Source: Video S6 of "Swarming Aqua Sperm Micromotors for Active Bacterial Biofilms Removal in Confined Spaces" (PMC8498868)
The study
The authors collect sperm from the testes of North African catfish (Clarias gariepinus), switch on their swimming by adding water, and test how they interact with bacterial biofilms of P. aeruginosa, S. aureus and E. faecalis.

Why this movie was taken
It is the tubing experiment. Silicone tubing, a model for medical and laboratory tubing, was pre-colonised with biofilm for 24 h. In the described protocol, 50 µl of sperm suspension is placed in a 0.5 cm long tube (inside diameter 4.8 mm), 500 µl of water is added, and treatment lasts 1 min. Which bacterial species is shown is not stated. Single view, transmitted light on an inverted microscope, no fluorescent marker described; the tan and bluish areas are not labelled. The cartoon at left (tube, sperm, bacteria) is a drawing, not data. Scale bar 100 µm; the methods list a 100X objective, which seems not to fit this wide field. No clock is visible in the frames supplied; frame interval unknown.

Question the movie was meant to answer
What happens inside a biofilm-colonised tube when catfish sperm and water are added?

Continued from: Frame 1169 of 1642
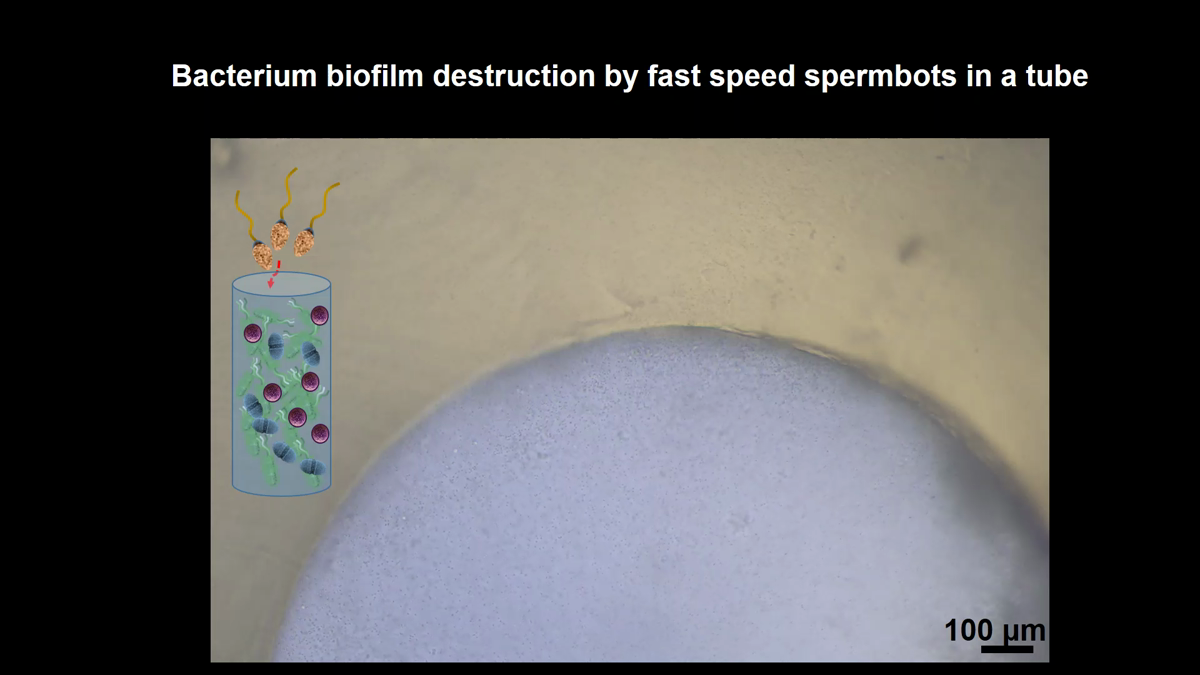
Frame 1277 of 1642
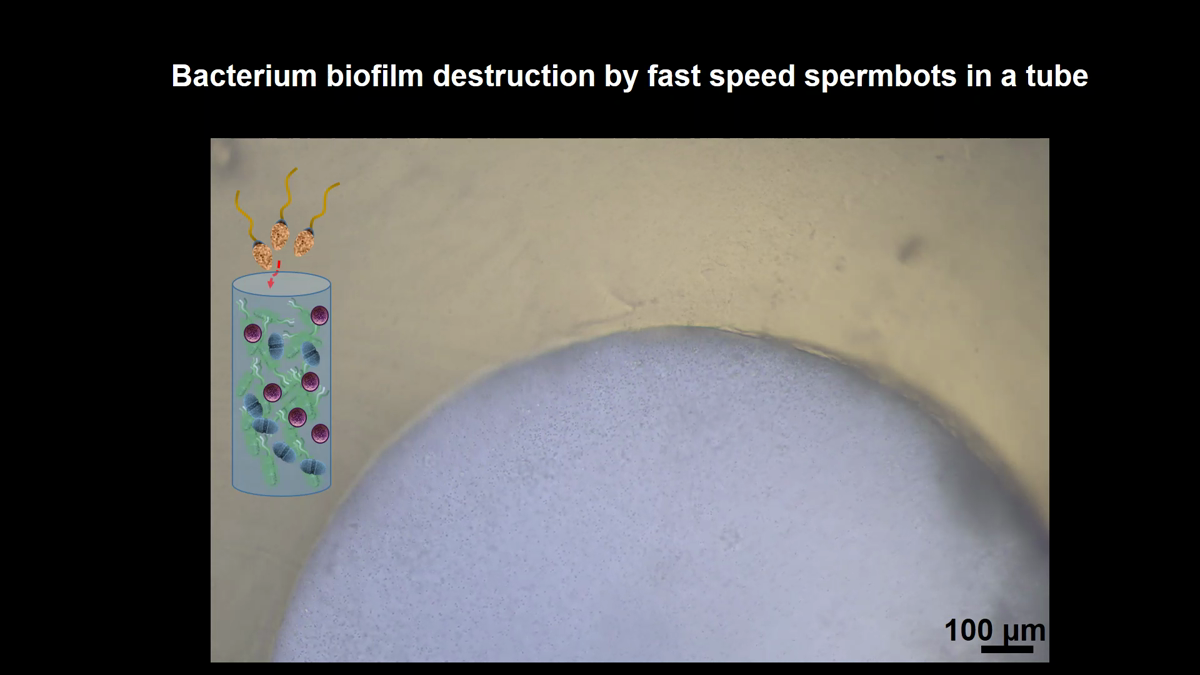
The slow current is drawing the fine material under the arch out into a wider band, so the probable sperm and bacteria spread into the lumen as well as collecting by the wall. Specks fill in gradually down the left shoulder of the band and farther from the wall, while granules persist beneath the crest. A small dark cluster on that shoulder drifts about 40 µm inward, roughly 12 µm/s if playback is near video rate. Its outline softens among finer specks but it remains recognisable, so it is probably slipping out of focus more than coming apart.

The larger free clump moves about 35 µm inward and sideways, near 10 µm/s, and stays intact. Most fine specks can be followed for a second or more, and they too share this pace, with little scatter around it. Specks, cluster and clump therefore travel with the fluid. Collective beating elsewhere could help drive that fluid, but the cells in view are not swimming freely. The dark layer beside the shaded wall persists at about 100 µm, and the ragged lining keeps its outline, so biofilm detachment remains unproven.

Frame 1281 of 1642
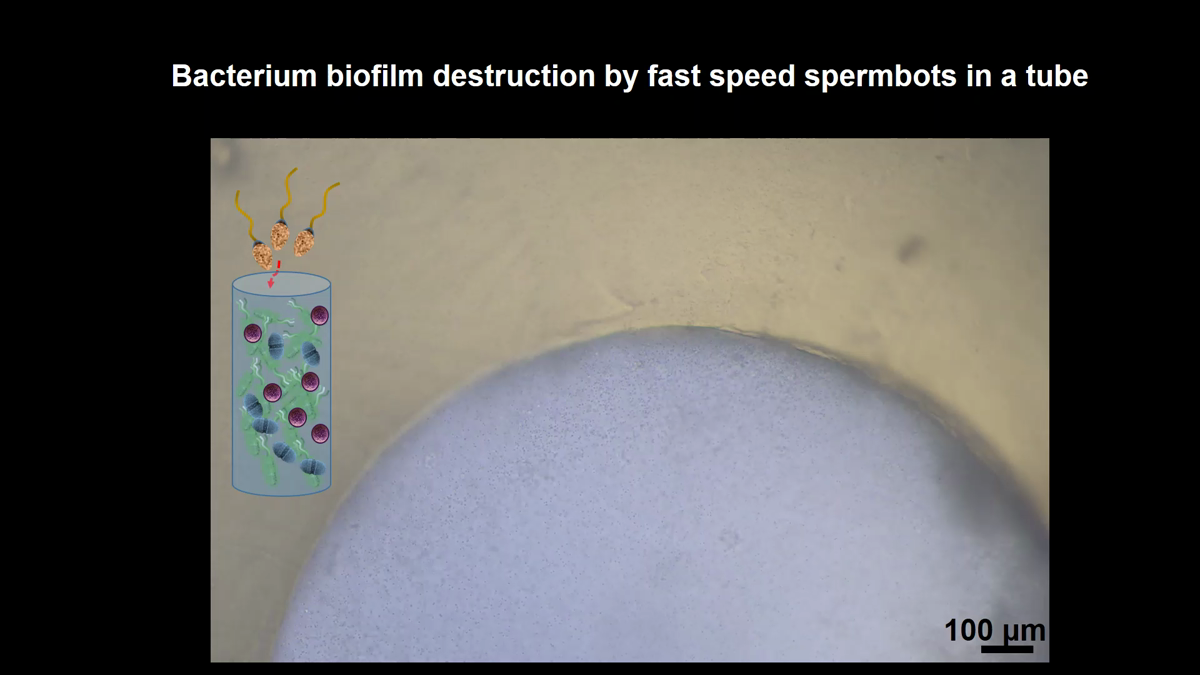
The system did not visibly change over these four frames. The probable sperm and bacteria keep the same broad, loose band, from beneath the crest down its left shoulder. The fine specks as well as the larger granules keep their arrangement and shift together by only about 2 µm, as expected if the slow current continues for roughly 0.15 s at video rate. The loose darker group on the shoulder neither spreads nor breaks up.

A sperm swimming at 100 µm/s would cover about 15 µm in that time, and many swimmers would scramble the pattern. It stays almost the same, so most specks are not swimming: they are probably spent or immotile sperm, bacterial clusters, or both. A small minority of moving cells would still escape notice. The wall lining also holds, with no new fragment leaving it.

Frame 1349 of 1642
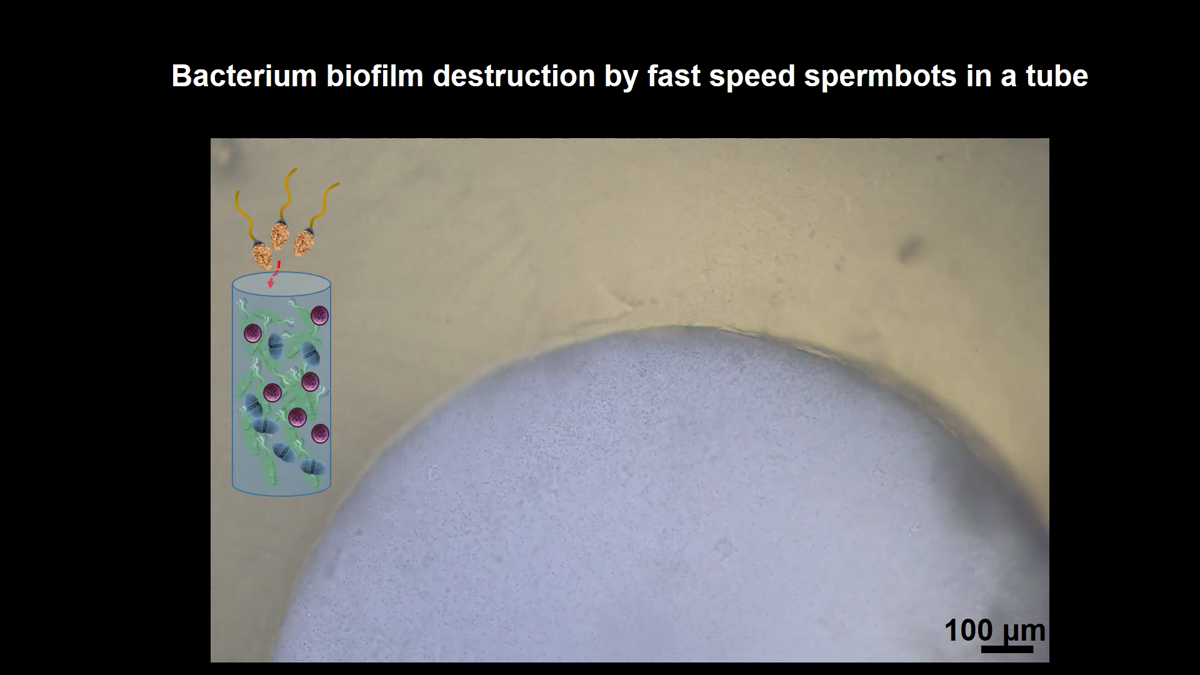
The slow current is still carrying free bodies away from the wall, while the probable sperm and bacteria keep their broad band from beneath the crest down the left shoulder. The large clump drifts about 20 µm deeper, roughly 9 µm/s if playback is near video rate, and stays intact. A small pale body by the left shoulder moves steadily inward by a similar amount. The fine specks between them move the same way at about 10-13 µm/s, so the current passes through the band itself and carries everything in it.

Because the band persists while its members move inward, material must be replaced as it leaves. Fresh particles probably arrive beside the wall from another depth of the tube; bacteria shed by the lining could add to them, but none are seen to leave it. The dark layer along the shaded wall also thickens slightly, to about 110 µm, so dense material is still gathering on that side. The ragged lining holds, and neither biofilm detachment nor fast swimming is shown.

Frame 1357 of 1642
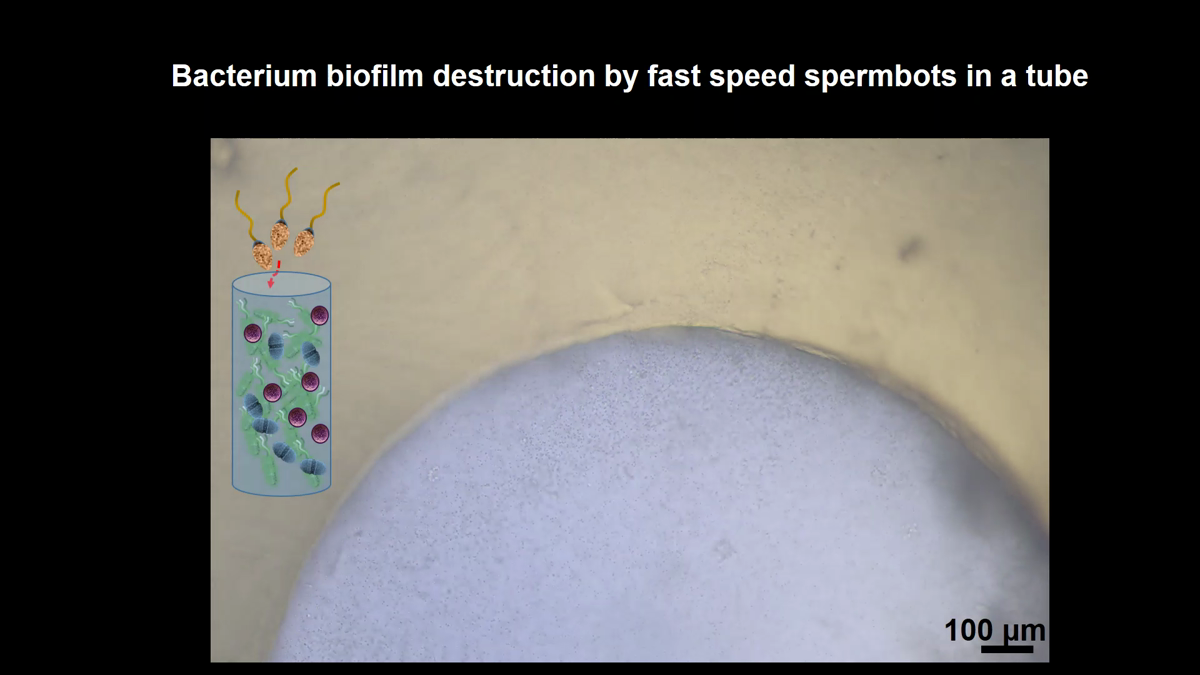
The system did not visibly change over these eight frames. The probable sperm and bacteria keep their broad band from beneath the crest down the left shoulder; its specks and the large clump shift together by no more than about 4 µm, as expected if the slow current continues for about 0.3 s at video rate. Two small pale bodies toward the shaded wall look crisper, but both were already faintly present and the whole picture brightens here, so they are not newly released biofilm.

Timing may matter for the sperm. At video rate, about 44 s have passed since the first cloud appeared. Sperm of freshwater fishes are known for small energy reserves and short motility (PMC13565002). Many here could therefore be slowing or spent, which would suit the passive drift seen, although the specks were already drifting together at the start and neither playback speed nor activation time is known. The wall lining still holds.

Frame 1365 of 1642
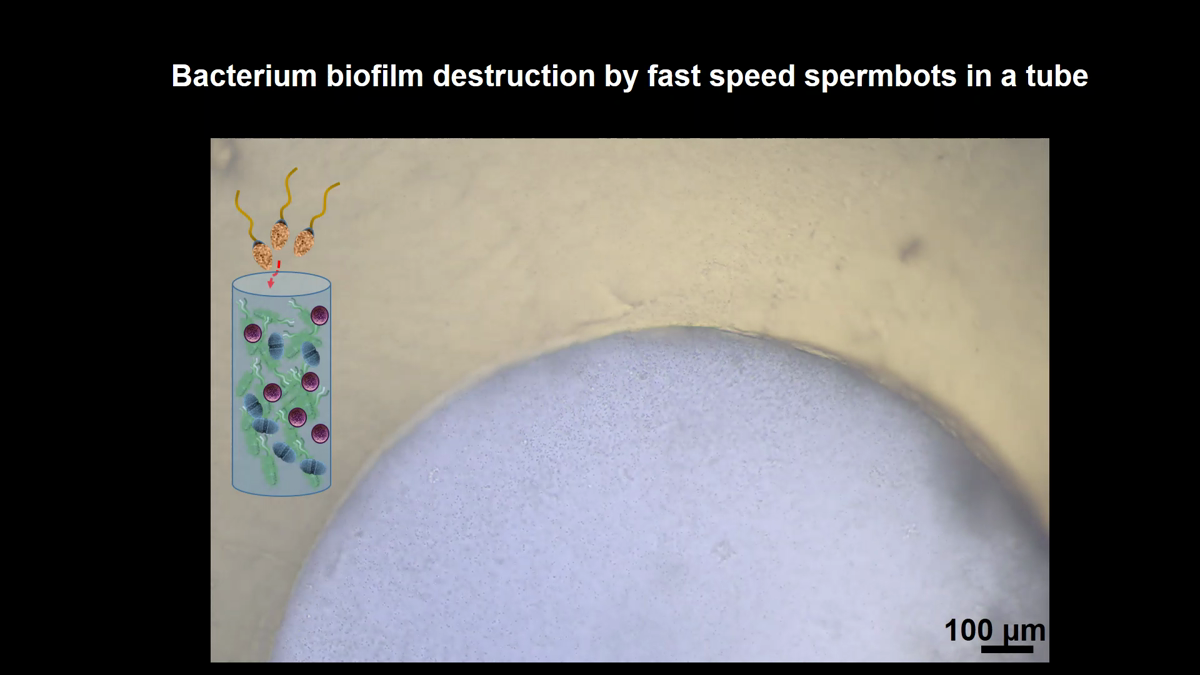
The system did not visibly change over these eight frames. The probable sperm and bacteria stay spread from beneath the crest through the fluid beside the left wall. There they lie mostly as separate specks rather than packed against the lining, so few cells seem to be pressing on any attached biofilm at this moment.

The small pale body off the left shoulder, the larger clump and the fine specks each shift inward by only about 2-4 µm, which is what the slow current should give in 0.3 s at video rate. A dark granule by the left wall fades without moving, as do many specks, because the whole picture is brightening; release or breakup is not needed to explain it. A sperm still swimming at 100 µm/s would cover about 30 µm here, and many such cells would disorder the speck pattern. It stays ordered, so most are carried passively, though a few swimmers could be missed. The ragged lining keeps its outline and sheds no visible fragment.

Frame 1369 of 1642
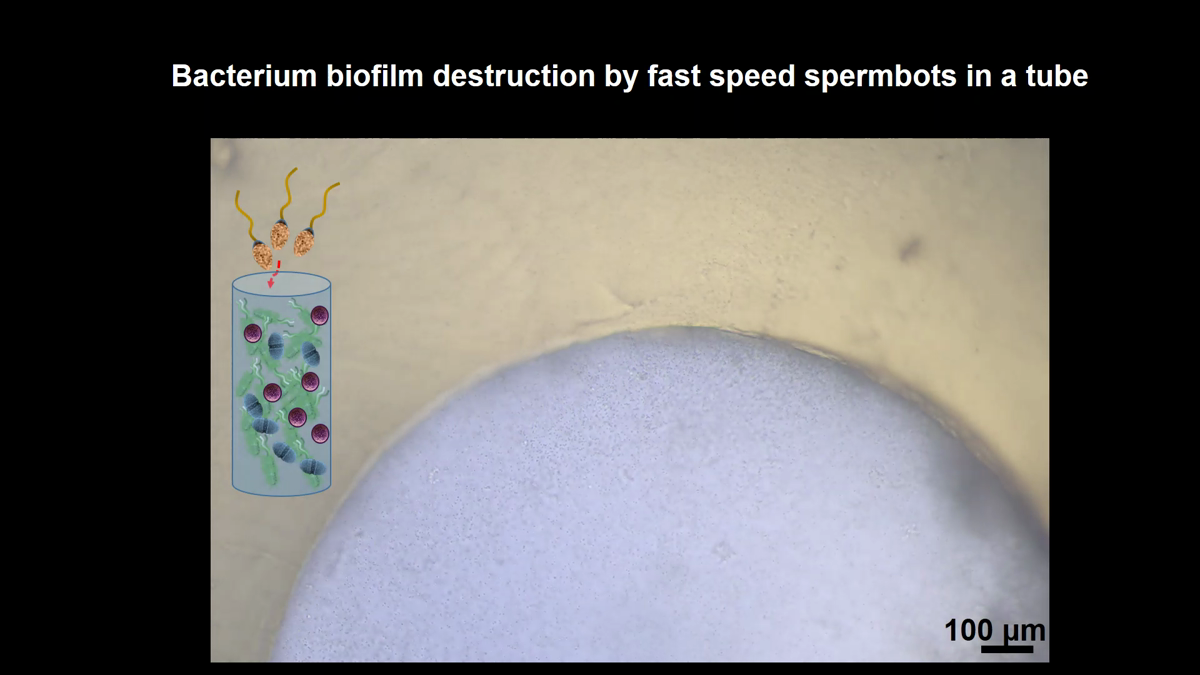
The system did not visibly change over these four frames. The probable sperm and bacteria keep the same loose band from beneath the crest down the left shoulder. The fine specks and the large clump deeper in the lumen shift together by only about 2-3 µm, as the slow current should carry them in about 0.15 s at video rate.

The small pale body off the left shoulder is a curved group of bright granules about 30 µm long, and the granules keep their spacing. They are probably stuck together by matrix or agglutination, and no beating flagella visibly jostle them. So brief a test says little about how strongly they are bound. The speck pattern is preserved almost unchanged, so most particles are not swimming independently, though a few cells could be. The ragged lining holds and sheds no visible fragment.

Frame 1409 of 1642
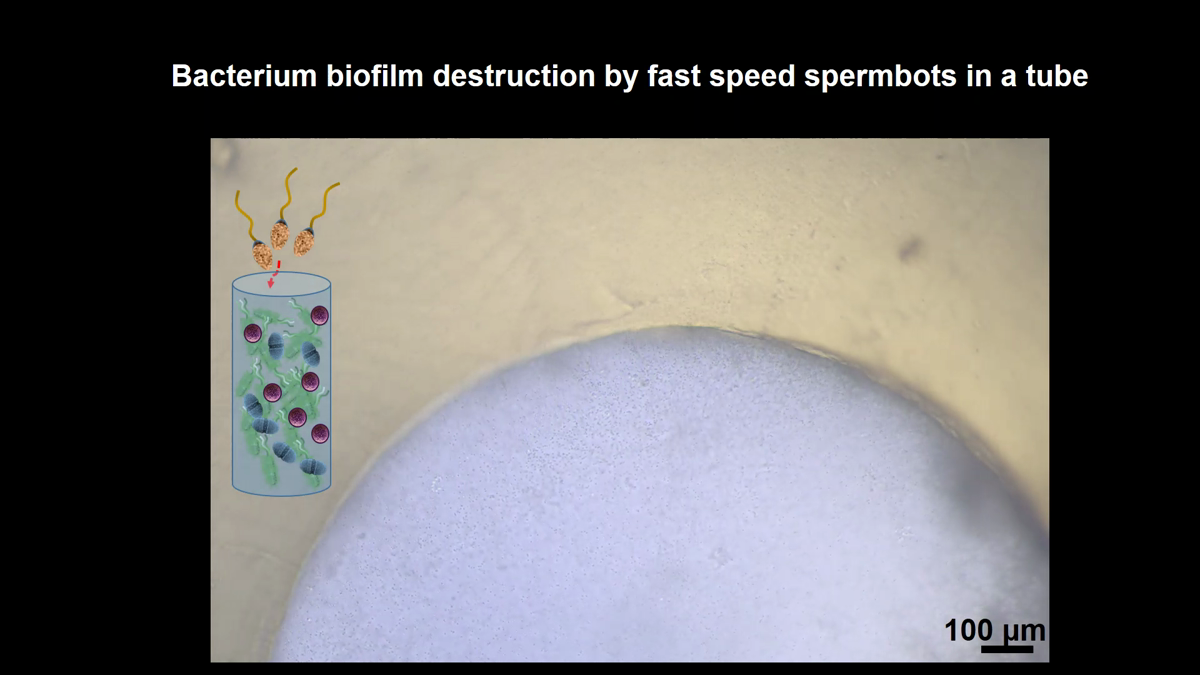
The slow current is carrying the fine band as well as the bodies around it. The specks of probable sperm and bacteria drift roughly 16 µm inward in mid-lumen and a little less beneath the crest. The curved group beside the shoulder moves about 16 µm and keeps its shape, and the large clump moves about 13 µm. These distances suggest about 9-12 µm/s if playback is near video rate, with slower motion near the wall. Flow therefore passes through the band.

At that rate 1.3 s has passed, enough for sperm swimming straight at 100 µm/s to cover about 130 µm and smear the pattern. Instead most specks can be followed individually, and their speeds differ from the shared drift by only a few micrometres per second. So most particles here are weakly motile, spent or non-sperm. Tight circling would also show as scatter around the drift, and little is seen, although flagella held in place would not be resolved. The ragged lining keeps its outline and sheds no visible fragment.

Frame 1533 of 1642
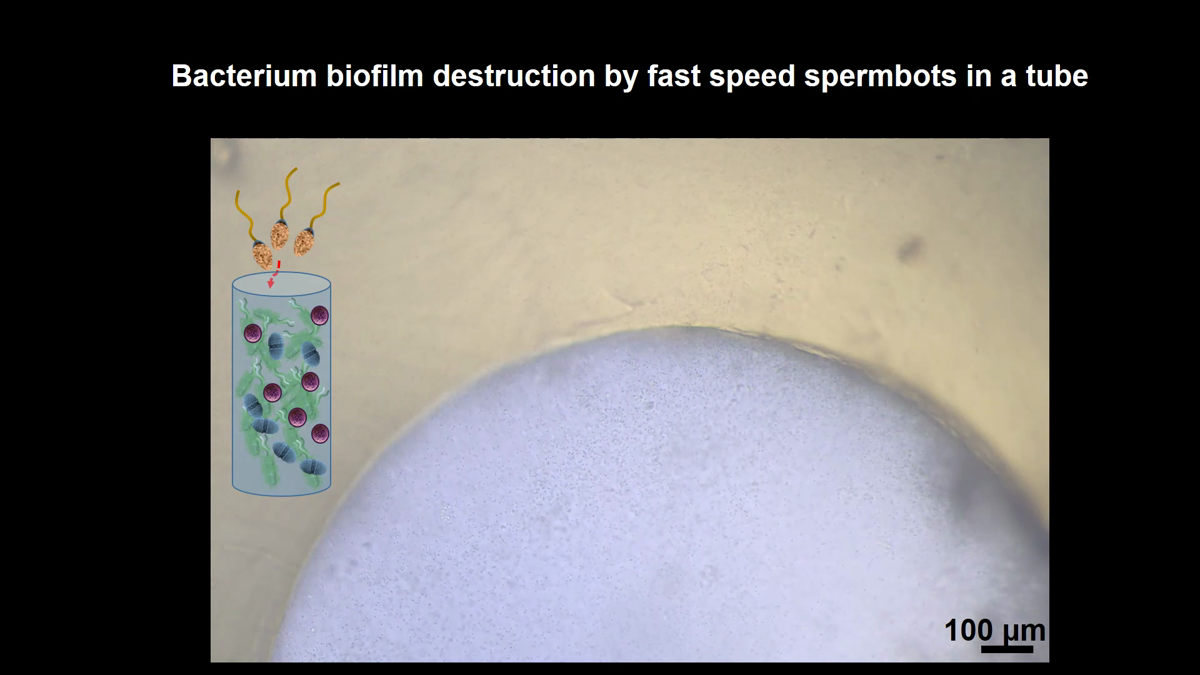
Fine particles, probably sperm with bacteria, now occupy more of the lumen beneath the arch, and the slow current is drawing them inward. The band, until now densest from the crest down the left shoulder, gradually extends along the opposite shoulder, where specks thicken beside the shaded wall. The current there runs away from the wall: pale granular groups drift about 45-50 µm inward, roughly 11-12 µm/s if playback is near video rate, and the large clump moves about 36 µm.

The dark layer on that wall is changing too. Its inner part condenses into a narrower body with separate granules along its lumen side, while its lower part lightens next to the wall. Part of the layer may be lifting away as loosened biofilm, or a dense suspension of sperm and bacteria may be drawn out by the current and coming into focus. Because material leaves this side while specks accumulate near it, something must be resupplying them: flow from deeper in the tube, or bacteria and matrix shed by this layer. The ragged lining nearer the crest keeps its outline, and no fragment visibly leaves it. The specks share the drift, so fast swimming is not evident.

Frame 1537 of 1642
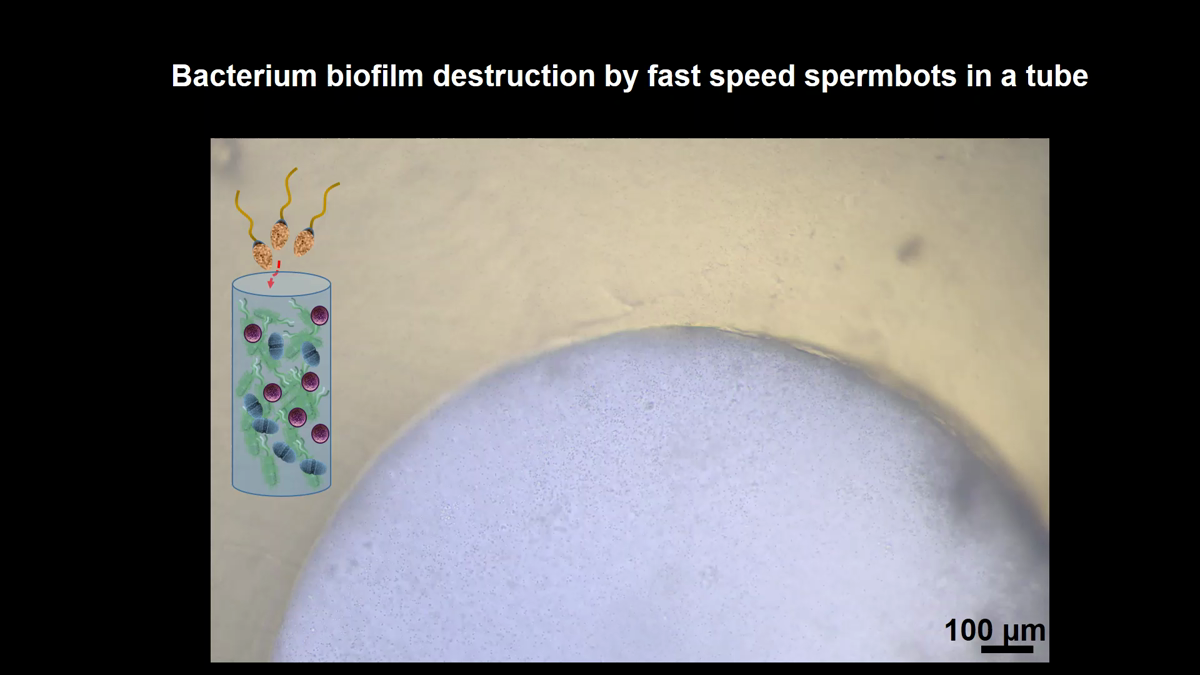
The system did not visibly change over these four frames. The probable sperm and bacteria keep the same spread, from beneath the crest down both shoulders. The fine specks, a compact granule under the crest and the large clump each stay within about 2 µm of their places. At video rate only about 0.15 s has passed, when the slow current should carry them just 1-2 µm, so this fits continuing flow without testing it strongly.

The specks come closest to the lining just beyond the crest, toward the shaded wall, whereas fewer show beside the wall on the left of the crest. If beating flagella are working on attached biofilm, that closer side is the likelier site, though wall shading may hide cells elsewhere. Here too the speck pattern is almost unchanged, so most visible particles are not swimming freely; beating by cells held in place would not be resolved. The ragged lining there keeps its outline and sheds no visible fragment.

